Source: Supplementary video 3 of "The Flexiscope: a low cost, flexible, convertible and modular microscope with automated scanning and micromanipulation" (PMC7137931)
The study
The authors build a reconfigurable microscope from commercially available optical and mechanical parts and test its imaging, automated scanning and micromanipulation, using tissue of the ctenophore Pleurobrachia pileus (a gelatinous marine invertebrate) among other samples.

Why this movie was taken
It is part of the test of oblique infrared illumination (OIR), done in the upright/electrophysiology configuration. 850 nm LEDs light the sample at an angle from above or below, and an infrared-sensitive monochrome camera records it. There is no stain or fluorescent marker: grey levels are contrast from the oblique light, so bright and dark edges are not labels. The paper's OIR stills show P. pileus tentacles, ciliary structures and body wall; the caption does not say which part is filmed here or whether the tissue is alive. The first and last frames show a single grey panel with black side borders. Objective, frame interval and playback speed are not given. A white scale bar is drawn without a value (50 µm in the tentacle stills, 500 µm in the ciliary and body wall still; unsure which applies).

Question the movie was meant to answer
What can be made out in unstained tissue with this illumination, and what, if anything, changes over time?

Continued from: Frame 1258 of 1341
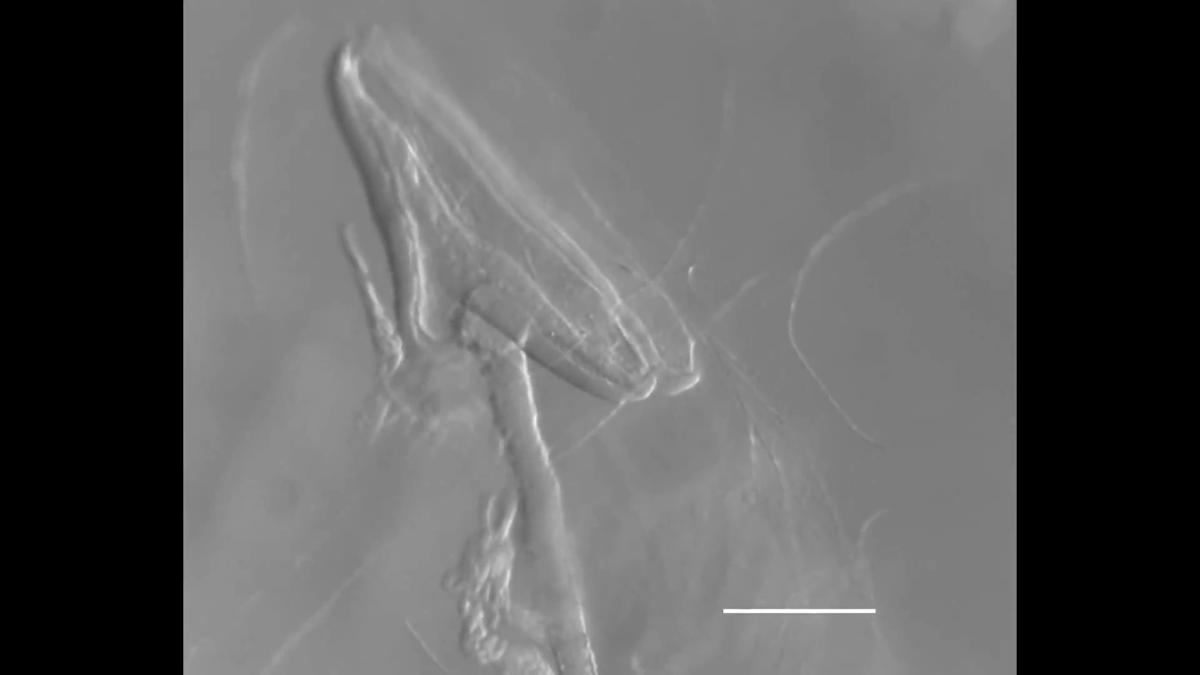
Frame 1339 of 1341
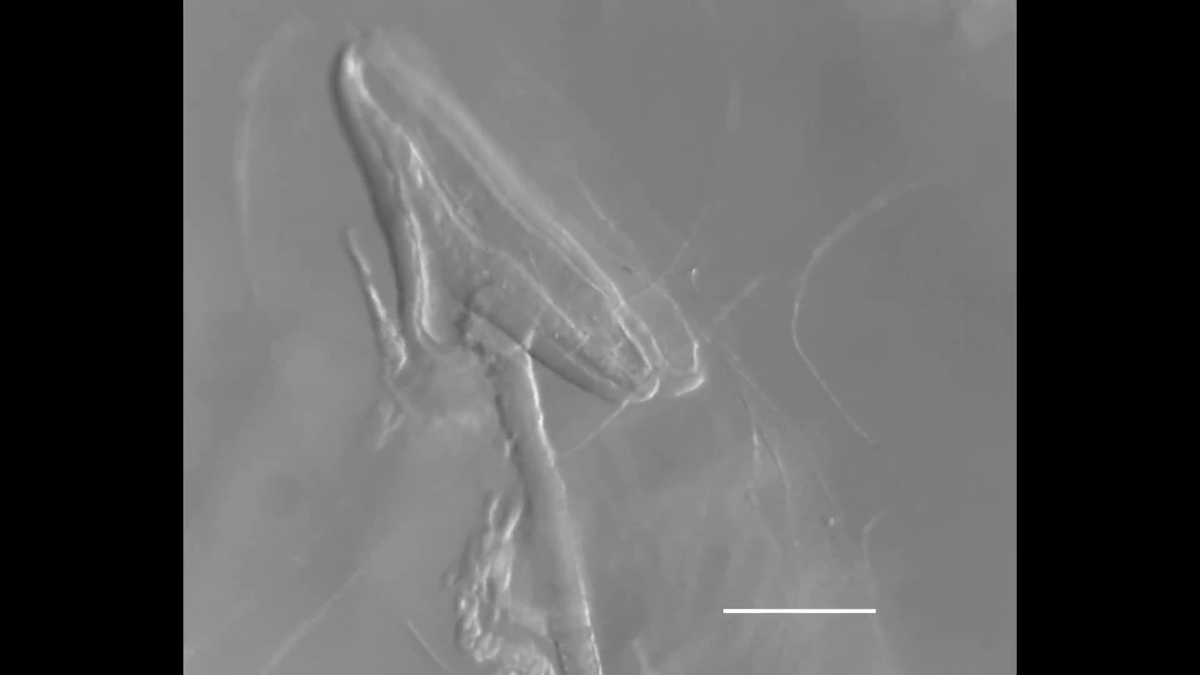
The tissue is tugged once more, weakly, and then relaxes until the movie is nearly over. Within the first three frames the lower stalk swings toward the blunt-end side by less than a tenth of the scale bar, its bend opens and the junction dips down the stalk, while the body hardly moves. The return is slow and restores the angle at the first thread. By the end the stalk is nearly back in place relative to the body, which has scarcely drifted.

This repeats the previous weak tug, so intermittent pulling along the stalk, with recovery in elastic fibres and viscous gel, remains the best reading. Smooth muscle outside the view could pull this way, but so could handling, so whether the tissue is alive stays open. A fine line across the lower stalk, already faintly there before the tug, persists during recovery: perhaps a crease, or an overlying strand. In the last frames a particle again rises between the threads beyond the blunt end, supporting local circulation of fluid. The ragged strands still show no resolved ciliary beat.

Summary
This unstained *Pleurobrachia* tissue behaves as a soft, tethered composite: a thin-walled body, a flexible stalk and fine threads, probably held in mesoglea or mucus. When pulled it deforms fast, then it recovers slowly. The stalk straightens within three frames at 124 and again, slightly, at 214 and about 373, bending back each time. Around these the whole piece slides and tilts (frames 136–240), together with out-of-focus material. Two lengthwise pulls follow, starting just before frames 517 and 709 and peaking near 540 and 730. Each narrows the body, draws its narrow end out of view and brings the outer filament against its flank, then reverses by about frames 616 and 840. Later the stalk straightens quickly just before frame 847, most strongly at 937–940, and weakly near 1115 and 1260, bending back more slowly each time. By frame 1339 body and stalk are close to their frame 76 form, so most of the deformation was reversible. The pulls probably came from outside the view, through smooth muscle or handling.

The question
The movie answers this partly. Oblique infrared light clearly resolves unstained margins, lengthwise strands, the stalk and its rough edge, ragged tissue and very fine threads (frames 76, 847 and 1339). Change over time is also clear: reversible stretching (frames 517–616 and 709–840) and repeated stalk straightening (frames 124, 214, 844, 940, 1115 and 1260). The cause is not clear. No strand visibly thickens as it shortens, no ciliary beat is resolved, and the source of the pull is never in view. A missing beat is weak evidence, because *Pleurobrachia* comb cilia can reach about 40 Hz (PMC10272528), which may outrun this camera. The movie therefore cannot say which organ this is or whether it is alive, and without a frame interval or scale value, speeds and forces cannot be measured.

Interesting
First, fast tugs with slow recovery recur about every 90 to 190 frames, weak at first, strongest around the two lengthwise pulls and at 940, then weak. Distant out-of-focus material hardly moves during them, unlike in the slow drifts near frames 136–240 and 619–640 and the jolt at 1018, so they are local pulls rather than bulk flow or a knocked stage. Episodic smooth-muscle contraction would fit, since isolated muscle cells of another ctenophore contract spontaneously (PMC13749725), but handling remains possible; my confidence is low. Timed recordings of undisturbed tissue, compared with muscle-relaxed or fixed tissue, would separate these.

Second, the first thread meets the stalk's bend in most intervals and survives both large pulls, with the angle repeatedly re-forming there. During those pulls it crosses the stalk's face, so it probably runs over the stalk instead of ending at it. It may be a muscle fibre or an elastic strand that sets the stalk's resting shape. I am moderately sure that it is a tether, but unsure of its identity. Phalloidin staining would test for muscle, and laser cutting would test for tension.

Third, small particles take nearly the same turning path between the threads beyond the blunt end at frames 352–388 and 1099–1132, and another rises there as the movie ends, while the tissue barely moves. Steady recirculating fluid is likely, and ciliated epithelium nearby could drive it, which would mean living tissue; swimming organisms are an alternative, and confidence is low. The slanted, comb-like strands beside the stalk show no beat and may only be torn epithelium or mucus. Seeding with beads, high-speed imaging and tubulin staining would decide.

